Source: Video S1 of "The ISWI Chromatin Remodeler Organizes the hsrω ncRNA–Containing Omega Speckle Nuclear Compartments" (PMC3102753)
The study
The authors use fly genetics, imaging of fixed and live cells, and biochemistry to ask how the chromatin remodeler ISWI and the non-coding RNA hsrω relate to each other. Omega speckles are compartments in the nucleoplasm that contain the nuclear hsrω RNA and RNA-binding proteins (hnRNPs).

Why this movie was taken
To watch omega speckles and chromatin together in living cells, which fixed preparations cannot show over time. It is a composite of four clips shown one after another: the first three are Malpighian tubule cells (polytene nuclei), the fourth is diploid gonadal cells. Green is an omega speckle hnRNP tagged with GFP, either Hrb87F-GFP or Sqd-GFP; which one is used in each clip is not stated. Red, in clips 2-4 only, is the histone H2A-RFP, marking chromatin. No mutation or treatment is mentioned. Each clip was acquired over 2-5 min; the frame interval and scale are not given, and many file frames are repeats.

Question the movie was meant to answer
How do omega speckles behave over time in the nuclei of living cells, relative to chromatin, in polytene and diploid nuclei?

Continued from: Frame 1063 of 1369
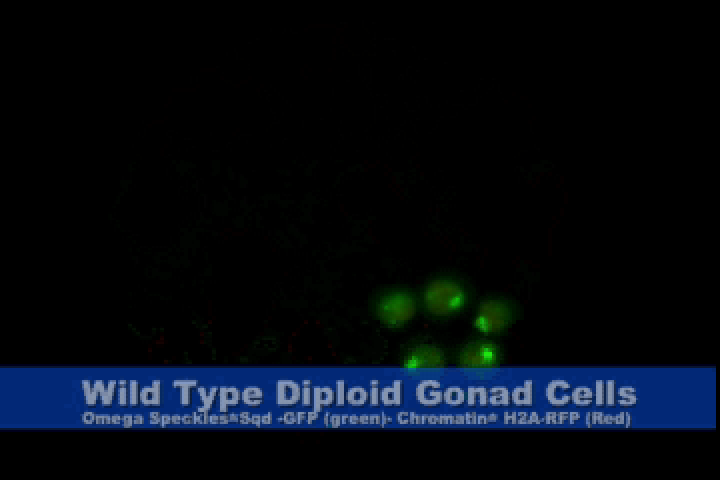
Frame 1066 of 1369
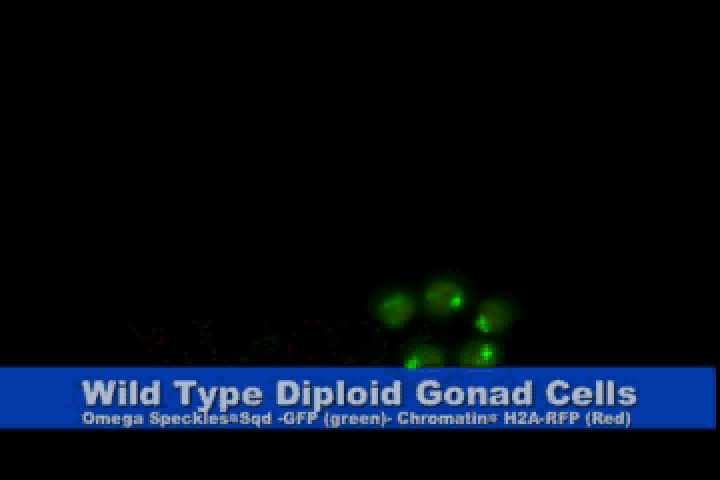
The gonad nuclei do not visibly reorganise over these few frames. In the four nuclei with a strong Sqd focus, it stays on the same side, and the diffuse Sqd pool and weak H2A signal are essentially unchanged. In the leftmost nucleus the weak Sqd spots look a little different, now more like a short streak, but this is no larger than scan or compression noise, so I would not call it speckle movement or merging.

Stability over so short an interval fits Sqd held on a locus or in clustered speckles, but it cannot tell a lasting anchor from a brief pause, especially as file frames are often repeated. One caution on my last note: the caption covers the lower edges of the two lower nuclei and may hide others, so the count of five is a minimum and the edge position of their foci is provisional.

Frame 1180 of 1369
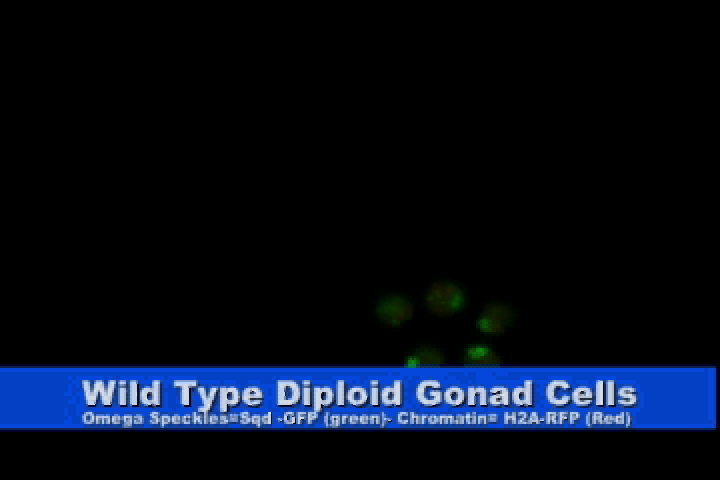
Most of these gonad nuclei keep their Sqd focus at a fixed site, but one focus relocates, so even these larger assemblies are not all locked in place. In the lower right nucleus it starts as a compact body on the right side, then shifts leftward by about a quarter of the nuclear width and spreads into a short bar along the upper edge, where it stays. The diffuse Sqd now extends to its right instead of its left, and neighbouring nuclei hold position, so group drift does not explain this. Movement of clustered speckles, rotation of that nucleus or a tilt in its depth could; H2A is too featureless to choose.

The upper nucleus's focus becomes fainter and less compact, at times looking like two spots along the same edge, perhaps loosening or changing depth; I would not call it splitting.

Sqd dims gradually in all the nuclei, while weak H2A becomes relatively easier to see. This fits GFP bleaching better than coordinated Sqd export.

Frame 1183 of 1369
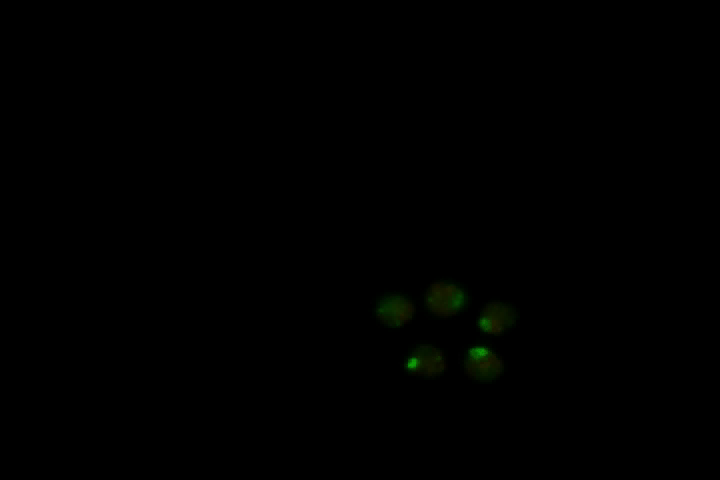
The gonad nuclei do not visibly reorganise over these few frames, but with the caption gone the two lower nuclei can be seen whole. There are five nuclei, and both provisional edge positions hold: the lower left nucleus keeps its strong Sqd focus at its left margin, and the lower right one has its broad focus against its upper margin, with most of the nucleus below. That supports the earlier relocation ending at the nuclear periphery, though not how it got there.

Away from the foci, H2A is weak and mottled through the nuclear interior, overlapping diffuse Sqd, and the foci mostly sit to one side of it. Sqd may therefore be concentrated in a space beside the bulk of the chromatin, or on a peripheral locus with little H2A signal; strong Sqd could also mask H2A within the focus. The lower left nucleus has a small second spot opposite its focus, possibly a separate speckle, so one focus need not hold all the clustered Sqd.

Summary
Tubule nuclei keep their tagged hnRNP in durable pools and in smaller, mobile bodies, probably omega speckles. In the first clip (frames 1-373), Hrb87F assemblies near the nuclear edge keep their places while compact bodies wander between them in steps of about 2% of the nuclear width per view. One body pulls off the elongated assembly (46-55), and another settles against the curved assembly and lifts off (145-163). In the second nucleus (376-748, replayed from about 565), speckles skirt nearly fixed H2A domains, and one pocket beside chromatin is occupied three times. In the third (754-1048, replayed from about 904), a body stays by a chromatin chain while two broad pools persist. In the gonad nuclei (from 1054), most Sqd foci stay put, although one relocates and broadens. The later recovery of Sqd brightness (about 1186-1235) is best explained as a dissolve back into the same clip, not new hnRNP.

This fits mobile hnRNP stores diffusing through spaces between chromatin, alongside pools probably held on or near chromosomal sites and exchanging some material with them. Gradual dimming is probably bleaching. Each clip spans 2-5 min, but the frame interval is unknown, so no rates can be given.

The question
The movie answers this partly. In polytene nuclei, compact hnRNP bodies are dynamic, mostly occupying spaces beside chromatin that itself barely moves. The clearest tracks are in the first clip, where one body is followed for about 45 views (115-283) with uncorrelated step directions, but chromatin is unmarked there. Relative to chromatin, the best evidence is the speckle skirting an H2A domain (388-430), the recurring pocket (415-532) and the body at the chromatin chain (754-853); that it then rounds the chain is less certain, because it dims first. The replays add no independent support.

Diploid nuclei show mostly stationary Sqd foci, with one relocation (about 1087-1126), but small speckles and chromatin spaces are unresolved. Single optical sections cannot separate departure from dissolution. Contact and separation were seen, but no lasting fusion. Nothing here tests ISWI or hsrω function.

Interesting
1. Hrb87F bodies leave and visit anchored assemblies. One separates from a tip that loses about a third of its signal (46-55), and another docks and undocks (145-163). The pools may exchange hnRNP as whole bodies. The contacts are clear in projection, but overlap at different depths could mimic them, most easily in the second. Fast full stacks, with photobleaching of the anchored assembly, would test this.

2. The body at the chain in the third nucleus stayed traceable for about 30 views, a similar one in open nucleoplasm for about 10 (754-853). Chromatin contact may slow speckles, or they may be confined beside it. Confidence is low: there is one example of each, and bodies in the first nucleus last as long with chromatin unseen. Three-dimensional tracking could compare residence times near and away from H2A.

3. Four of five gonad nuclei have a strong Sqd focus at or near the nuclear edge, and one focus relocated (1063-1183). It could be clustered speckles or Sqd on 93D. The foci are clear, their identity is not, and nuclear rotation or tilt could mimic the move. Tagging 93D and the nuclear envelope live, with photobleaching recovery of the focus, would separate these.

